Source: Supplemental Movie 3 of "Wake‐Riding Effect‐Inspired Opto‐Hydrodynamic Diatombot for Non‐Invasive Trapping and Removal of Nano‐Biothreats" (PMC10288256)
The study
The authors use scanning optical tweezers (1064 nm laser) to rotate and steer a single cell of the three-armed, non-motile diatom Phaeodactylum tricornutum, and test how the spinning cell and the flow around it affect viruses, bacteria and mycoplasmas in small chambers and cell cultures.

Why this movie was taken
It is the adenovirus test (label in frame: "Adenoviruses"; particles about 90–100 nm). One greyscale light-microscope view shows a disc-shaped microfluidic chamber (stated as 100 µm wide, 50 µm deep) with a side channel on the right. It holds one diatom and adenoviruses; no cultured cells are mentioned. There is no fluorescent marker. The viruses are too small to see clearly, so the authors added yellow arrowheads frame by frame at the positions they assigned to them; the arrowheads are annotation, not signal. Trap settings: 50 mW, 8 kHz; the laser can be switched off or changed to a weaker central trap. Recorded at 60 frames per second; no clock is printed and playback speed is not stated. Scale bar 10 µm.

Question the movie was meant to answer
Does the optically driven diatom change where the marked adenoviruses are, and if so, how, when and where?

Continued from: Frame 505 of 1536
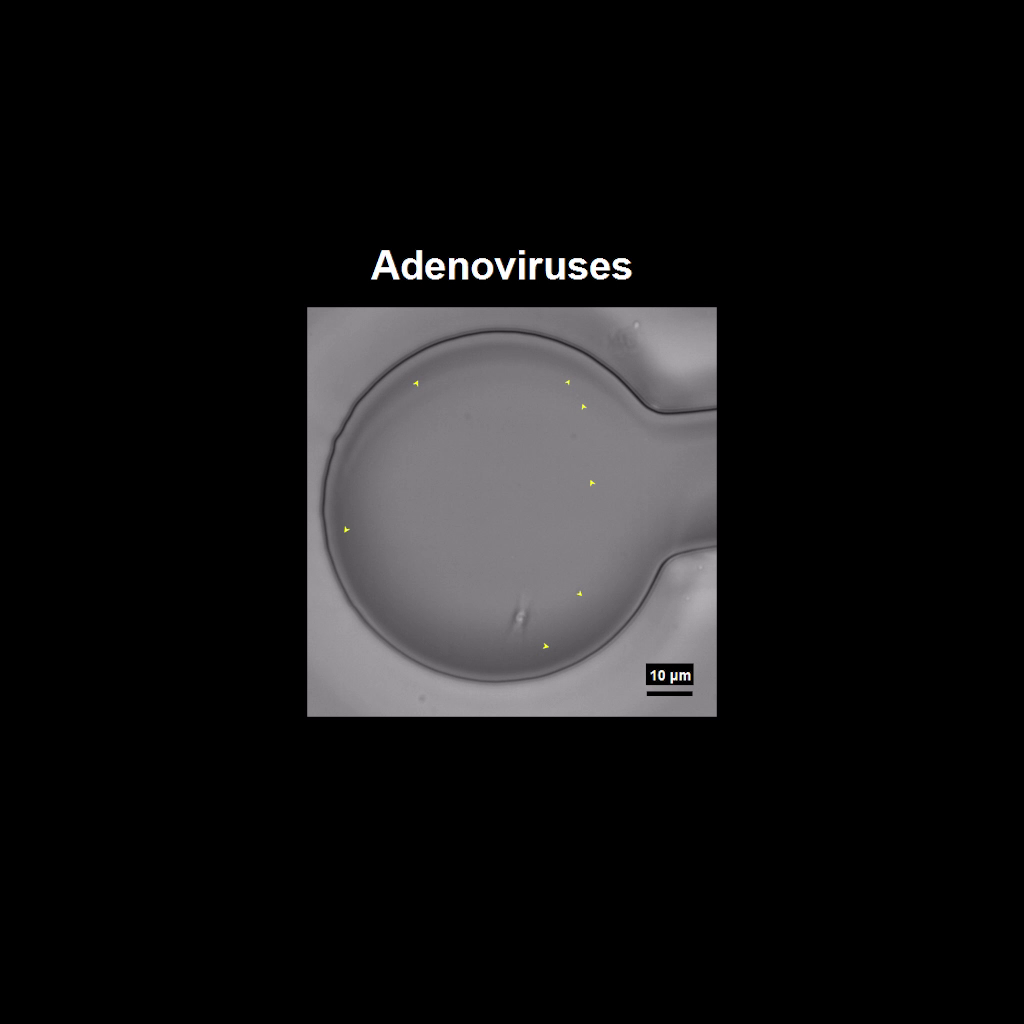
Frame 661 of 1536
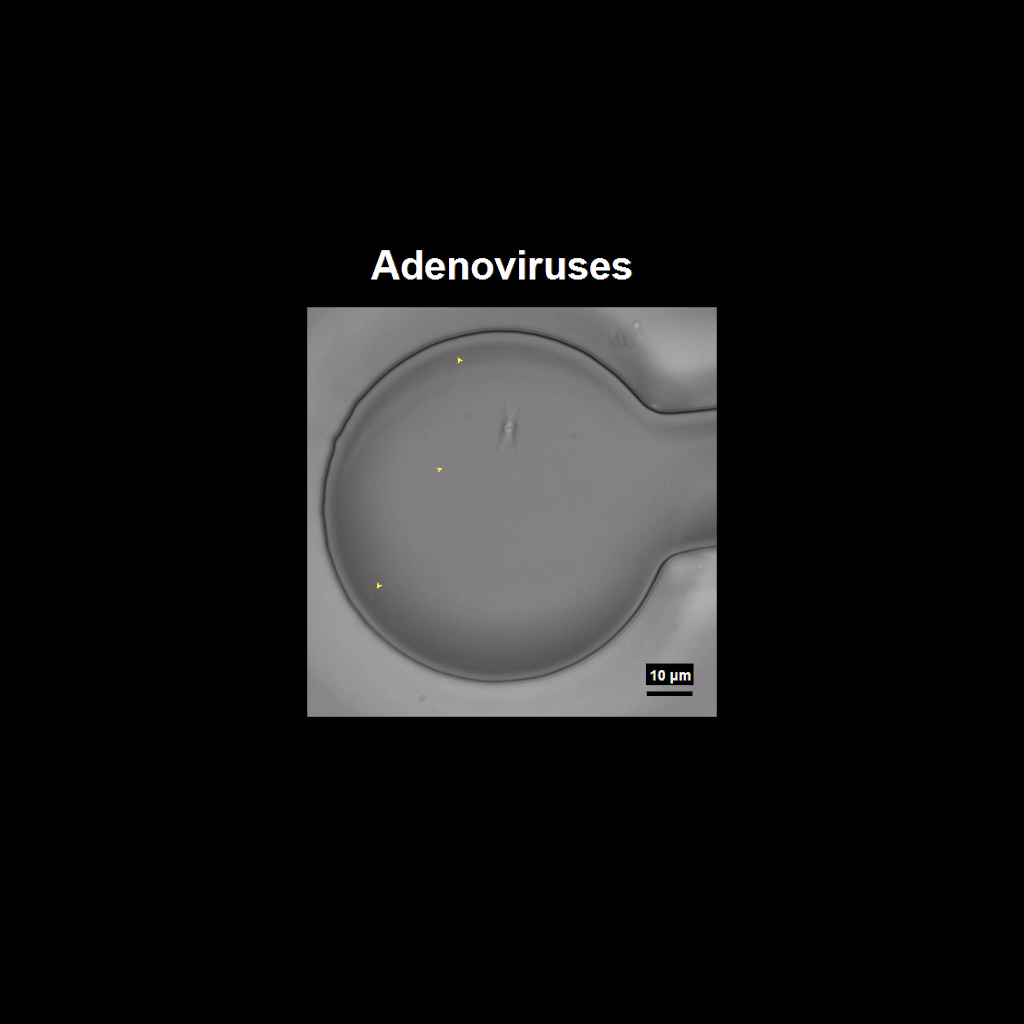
The circling diatom is carried up the channel side and into the upper chamber, and marked adenoviruses fall from 7 to 3, all in the half opposite the channel. It makes thirteen to fourteen anticlockwise turns, with the loop centre passing near the channel mouth before moving back inward.

One virus gives the clearest encounter so far. Its marker starts near the upper wall, above the loop, and moves in four steps of about 3–8 µm round its upper and inner side, in the cell's own sense. Its distance from the loop centre shrinks from about 19 to 11 µm, partly because the loop itself moves, and it then disappears as the cell comes within 5 µm. Entrainment by the swirl followed by capture fits well, though lost focus remains possible.

Three other markers go with the cell about 5–9 µm away just before or just after. A fifth, near the upper wall, disappears about 20 µm away as another appears far off, so annotation still contributes.

A far-wall marker creeps about 14 µm along the wall while another moves the opposite way. Both are far from the loop, so the swirl is local and not one circulation of the whole chamber.

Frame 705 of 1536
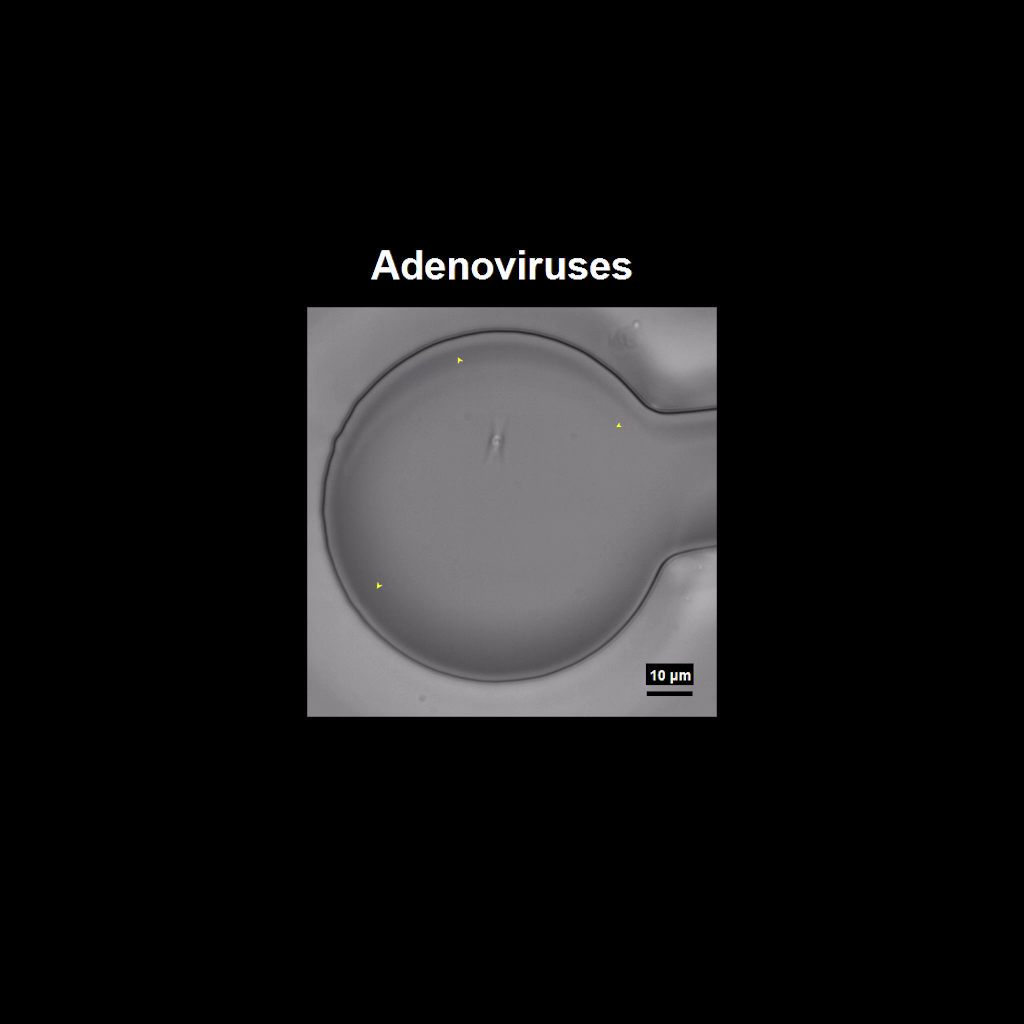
The trapped diatom keeps circling as its loop moves from the upper centre toward the far wall, and an adenovirus marker approaches its path before vanishing. The cell makes nearly four anticlockwise turns at a radius of about 8 µm. Its long axis only wobbles, so spin about that axis cannot be judged.

This is a second clear encounter. The inner marker shifts about 3 µm, then 5 µm, both in the cell's sense round the loop, while the loop moves toward it. It lies about 6 µm from the cell body, near an arm tip, when last seen, and is gone when the cell has moved on. That sequence fits entrainment followed by capture, though diffusion or lost focus could also explain it, and attachment is not resolved.

The count drops to 2, then returns to 3 when a marker appears beside the channel mouth, over 20 µm from the cell. It may be a capsid entering from the channel or coming into focus. Both wall markers stay fixed, so those capsids may be stuck, or their markers were not updated. The flow shows no visible reach there.

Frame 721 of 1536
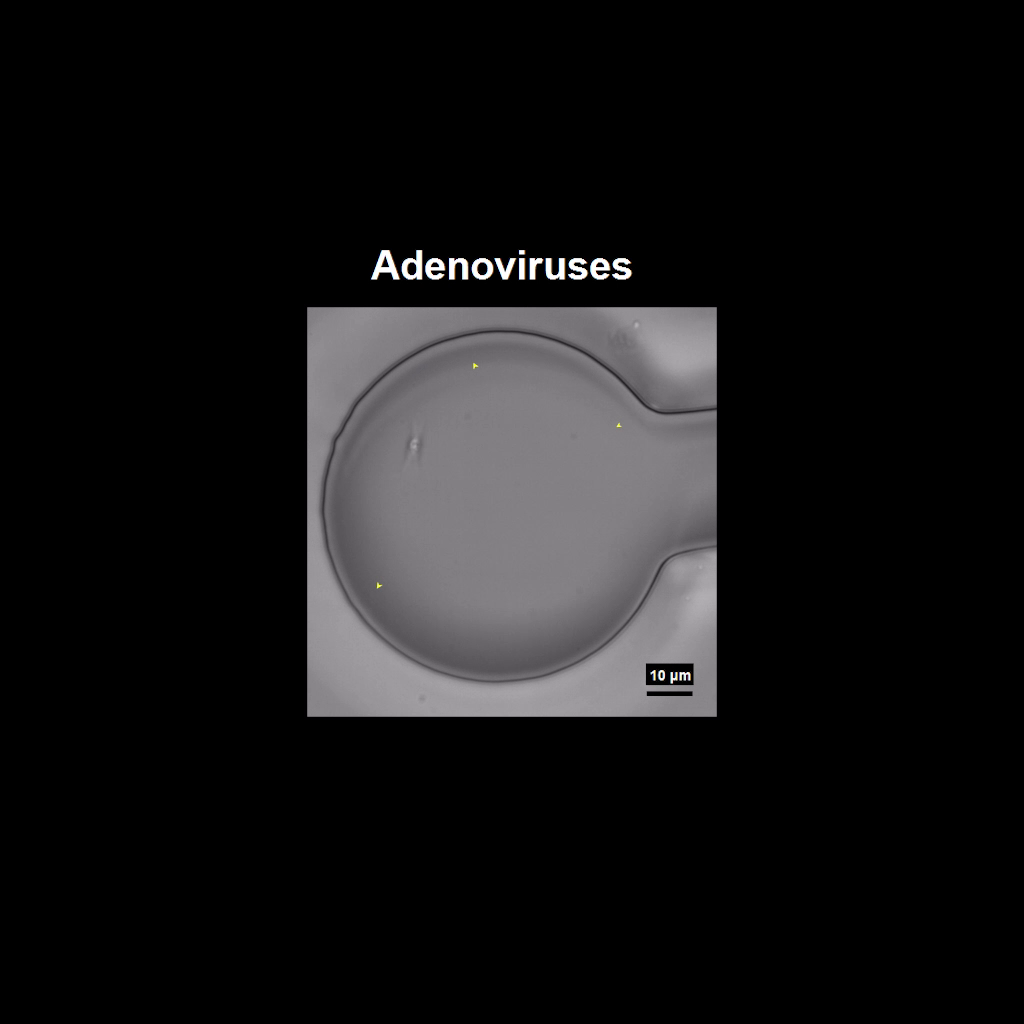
The trap keeps the diatom on its steered circuit while moving that circuit toward the far wall, and the three remaining adenovirus markers all persist. The cell travels about 11–14 µm between snapshots, all in the same rotational sense, completing roughly one and a half turns of a loop 8–9 µm in radius. Its long axis stays nearly fixed, so orbiting is well supported but spin is not.

The upper wall marker shifts about 4 µm, mostly along the wall toward the channel and slightly inward, so I was wrong to suggest that capsid might be stuck. Its direction opposes the cell's travel along that side of the loop, which fits Brownian drift, or weak recirculation, better than simple dragging. It then holds position as the cell passes about 14 µm away. The lower wall and channel-mouth markers do not move. Any capture probably requires a closer approach, or a capsid wandering into the swept region, as in the previous encounter.

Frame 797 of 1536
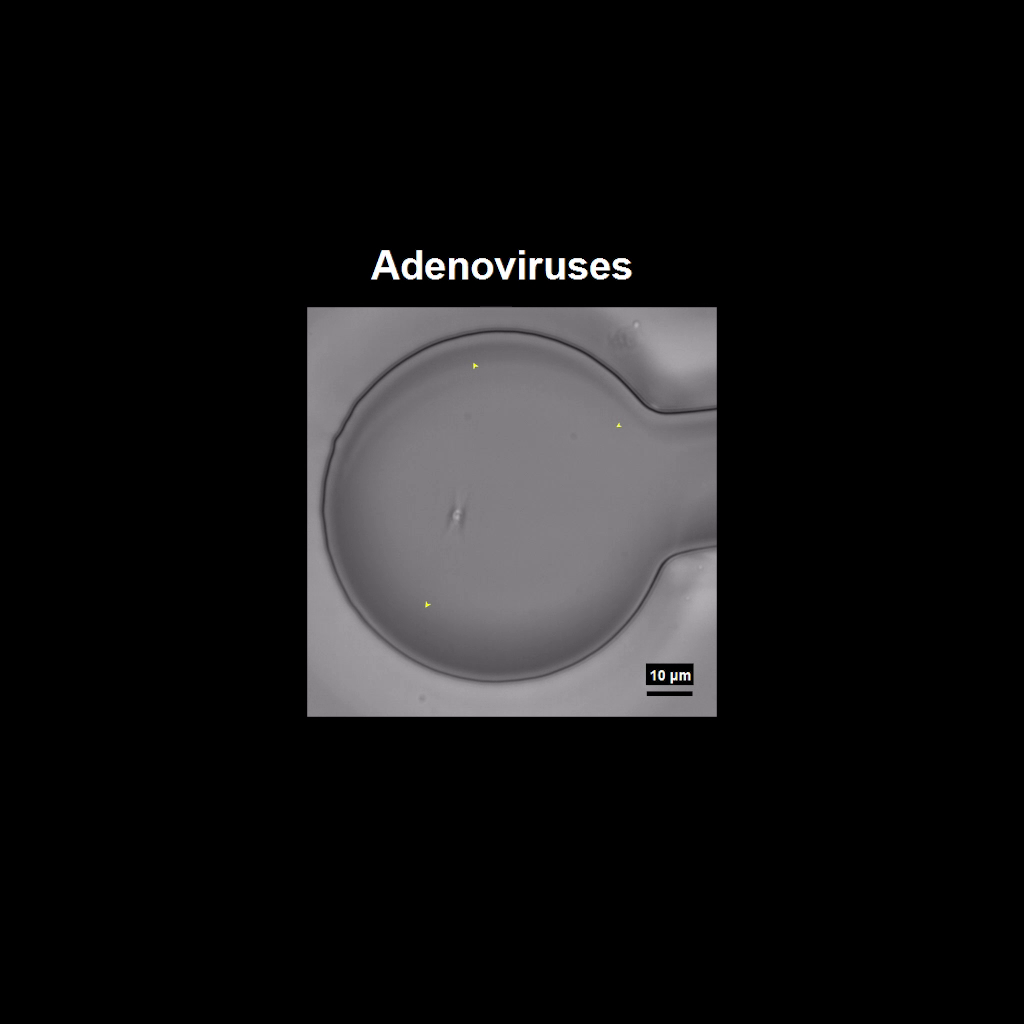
The diatom continues its circuit close to the far wall, then lower, while the last lower-wall adenovirus moves off the wall and toward the swept region. The cell makes six to seven anticlockwise turns of the same 8 µm loop as the trap shifts the loop first about 8 µm toward the far wall and then downward. Its axis tilts and recovers slightly.

The lower capsid's marker moves in two steps, about 7 µm along the wall and later 5 µm inward, so that capsid is probably not stuck either. Both steps run in the cell's own sense round the loop, as a weak outer swirl might carry it. But the marker then lies 20–30 µm from the loop centre, where shifts elsewhere have shown only a weak bias, so Brownian drift is at least as likely. The two steps are also far apart in time, with the marker still in between, although a free capsid should wander; the annotation is probably updated only now and then.

The upper-wall and channel-mouth markers do not move. All three persist, and the cell comes no closer than about 14–15 µm to the lower one, so none is close enough to test capture.

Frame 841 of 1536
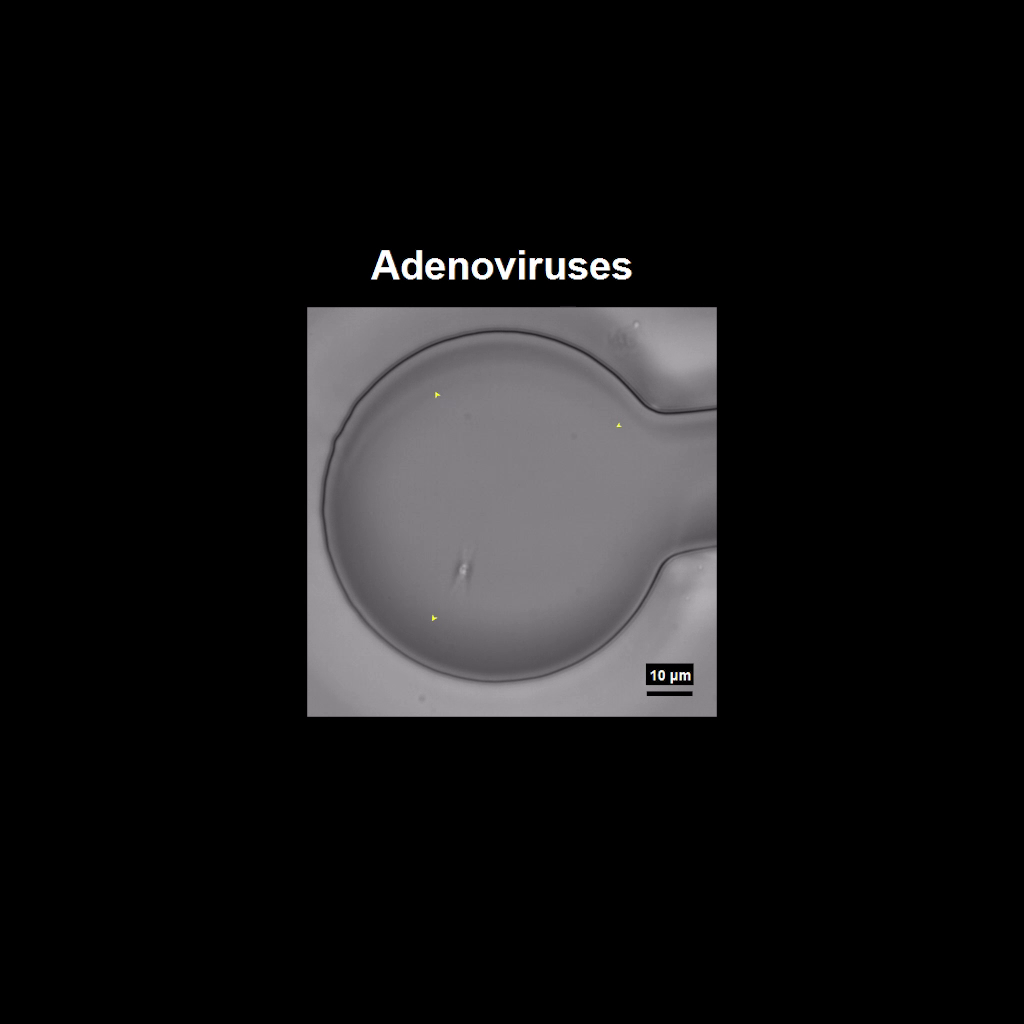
The diatom keeps circling while the trap carries its loop about 10 µm down the far-wall side toward the lower wall, yet all three adenovirus markers persist. The cell completes four anticlockwise turns at a radius of 8 µm, and its nearest approach to the lower capsid shortens to about 12 µm. Its axis barely tilts.

The lower capsid's earlier inward move was not a sustained approach: its marker jumps about 6 µm back outward, then, some 30 frames later, 2–3 µm inward. Such reversal suits Brownian wandering better than steady entrainment. The upper marker shifts about 10 µm toward the far wall and inward, from over 30 µm away, where the loop's flow should be weak. The two jumps come close together but not at the same moment, and the markers are still for long stretches around them, so each seems to be updated separately and only occasionally. That limits how closely their timing can be tied to the cell.

The channel-mouth marker stays put. No encounter is close enough to test capture.

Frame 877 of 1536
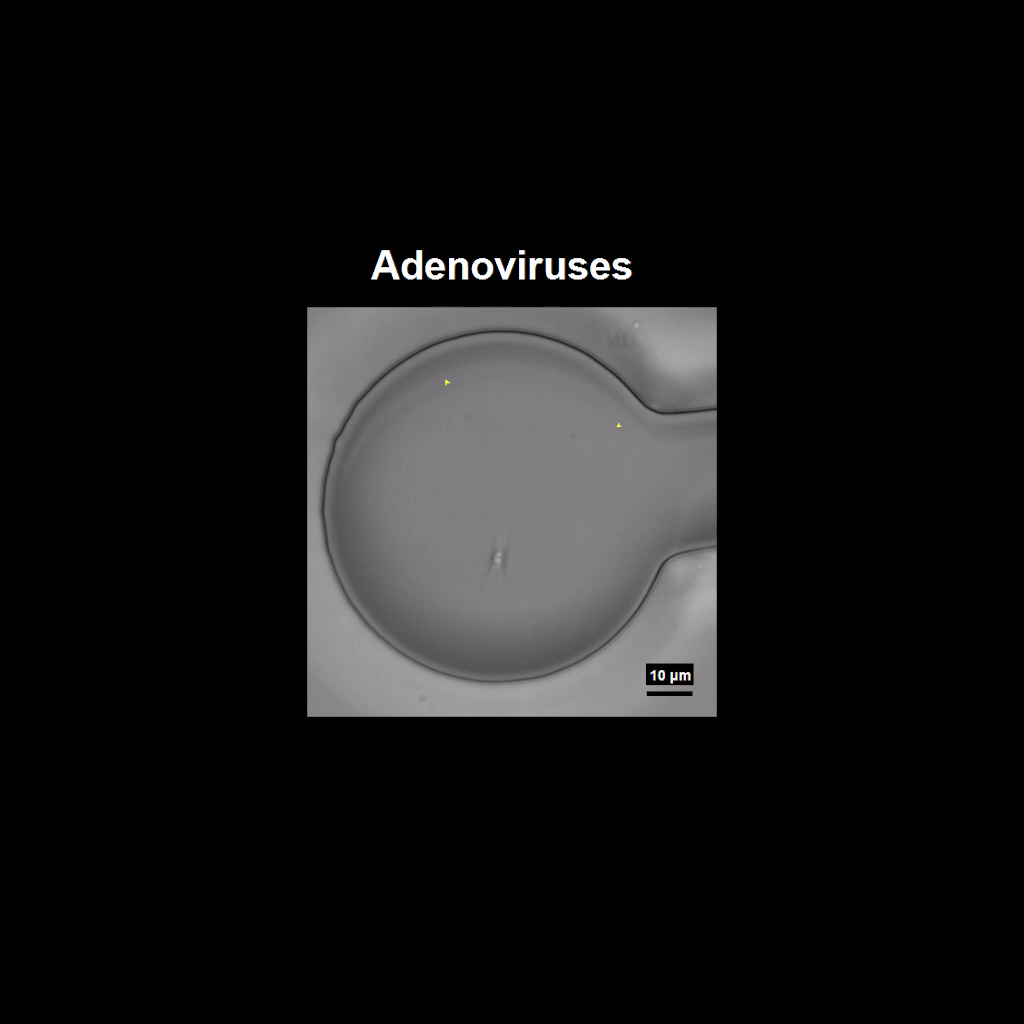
The diatom makes three more anticlockwise turns as the trap moves its loop through the lower chamber toward the centre line, and the lower adenovirus comes to the edge of the circuit and is lost, so marked viruses fall from 3 to 2. The cell's long axis barely tilts.

The lower capsid's marker first shifts about 4 µm along the lower wall, away from the cell. It is next marked about 12 µm inward and toward the far wall, only about 2 µm outside the loop, and within a few frames it is gone as the cell comes within about 5 µm of that spot. Capture from the edge of the circuit fits. The large step, however, runs against the loop's sense, so simple dragging by the swirl does not explain it, and a jump that big in so few frames may join two particles under one label. The upper marker, about 30 µm away, shifts just afterwards, so the two are not updated together. Attachment is unseen, and lost focus remains possible. The channel-mouth marker stays fixed.

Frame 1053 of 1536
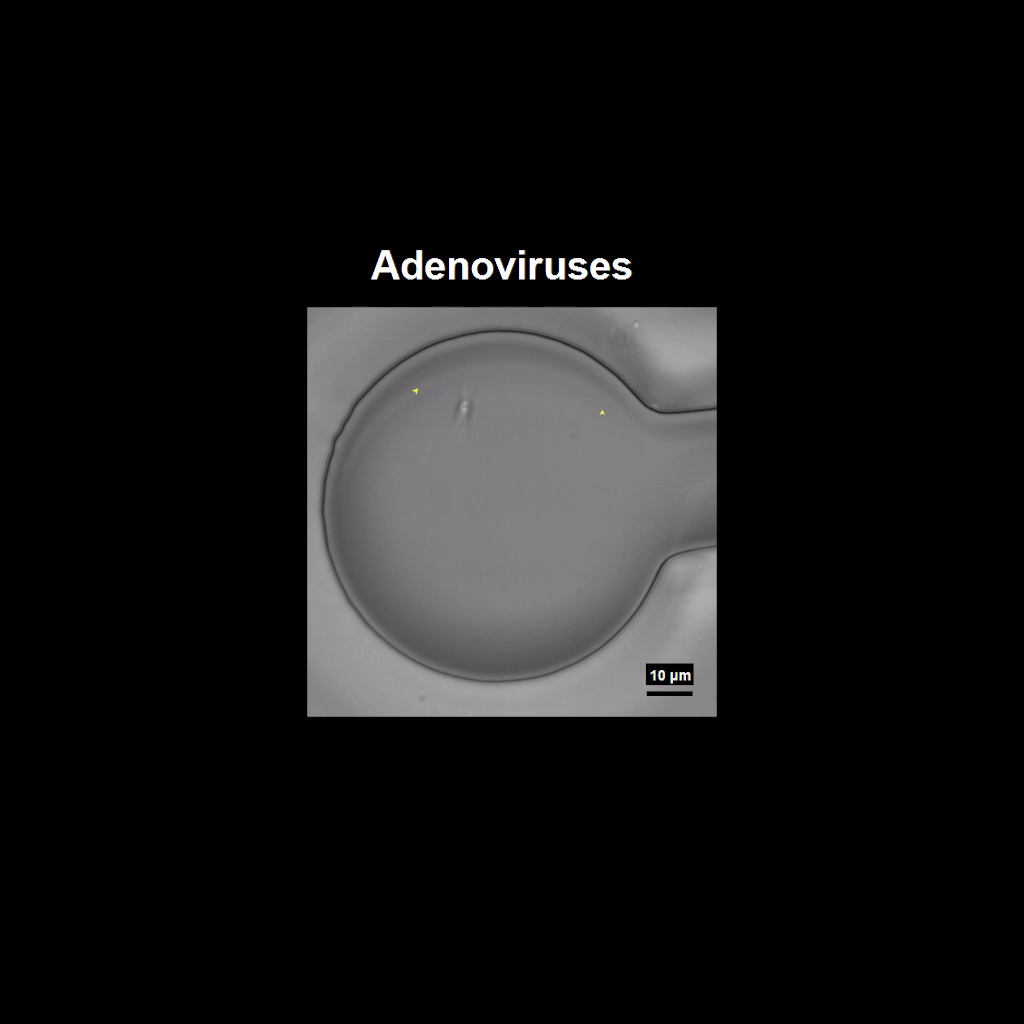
The trap takes the circling diatom from the lower chamber round the channel side and up to the upper wall region, where it nears one of the last two adenoviruses, yet both remain marked. This takes about fifteen anticlockwise turns, with the loop centre tracing a wide arc. The long axis still only tilts.

The upper capsid is displaced as the loop arrives. After two small shifts of about 2 µm, its marker moves 9–10 µm toward the far wall, in the direction the cell travels along that side of the loop. The shift comes while the cell is still about 13 µm from it; by the next pass the cell is within 4 µm of the vacated spot and the capsid lies about 11 µm away. Fluid dragged along ahead of the cell could do this, so an approach need not capture a virus.

The channel-mouth marker shifts about 5 µm inward earlier in this passage, with the cell about 15 µm away and again in the loop's sense. That capsid is therefore probably not stuck. Because the two markers move at different times, each when the loop is near, these shifts are better explained by local flow than by a shared update.

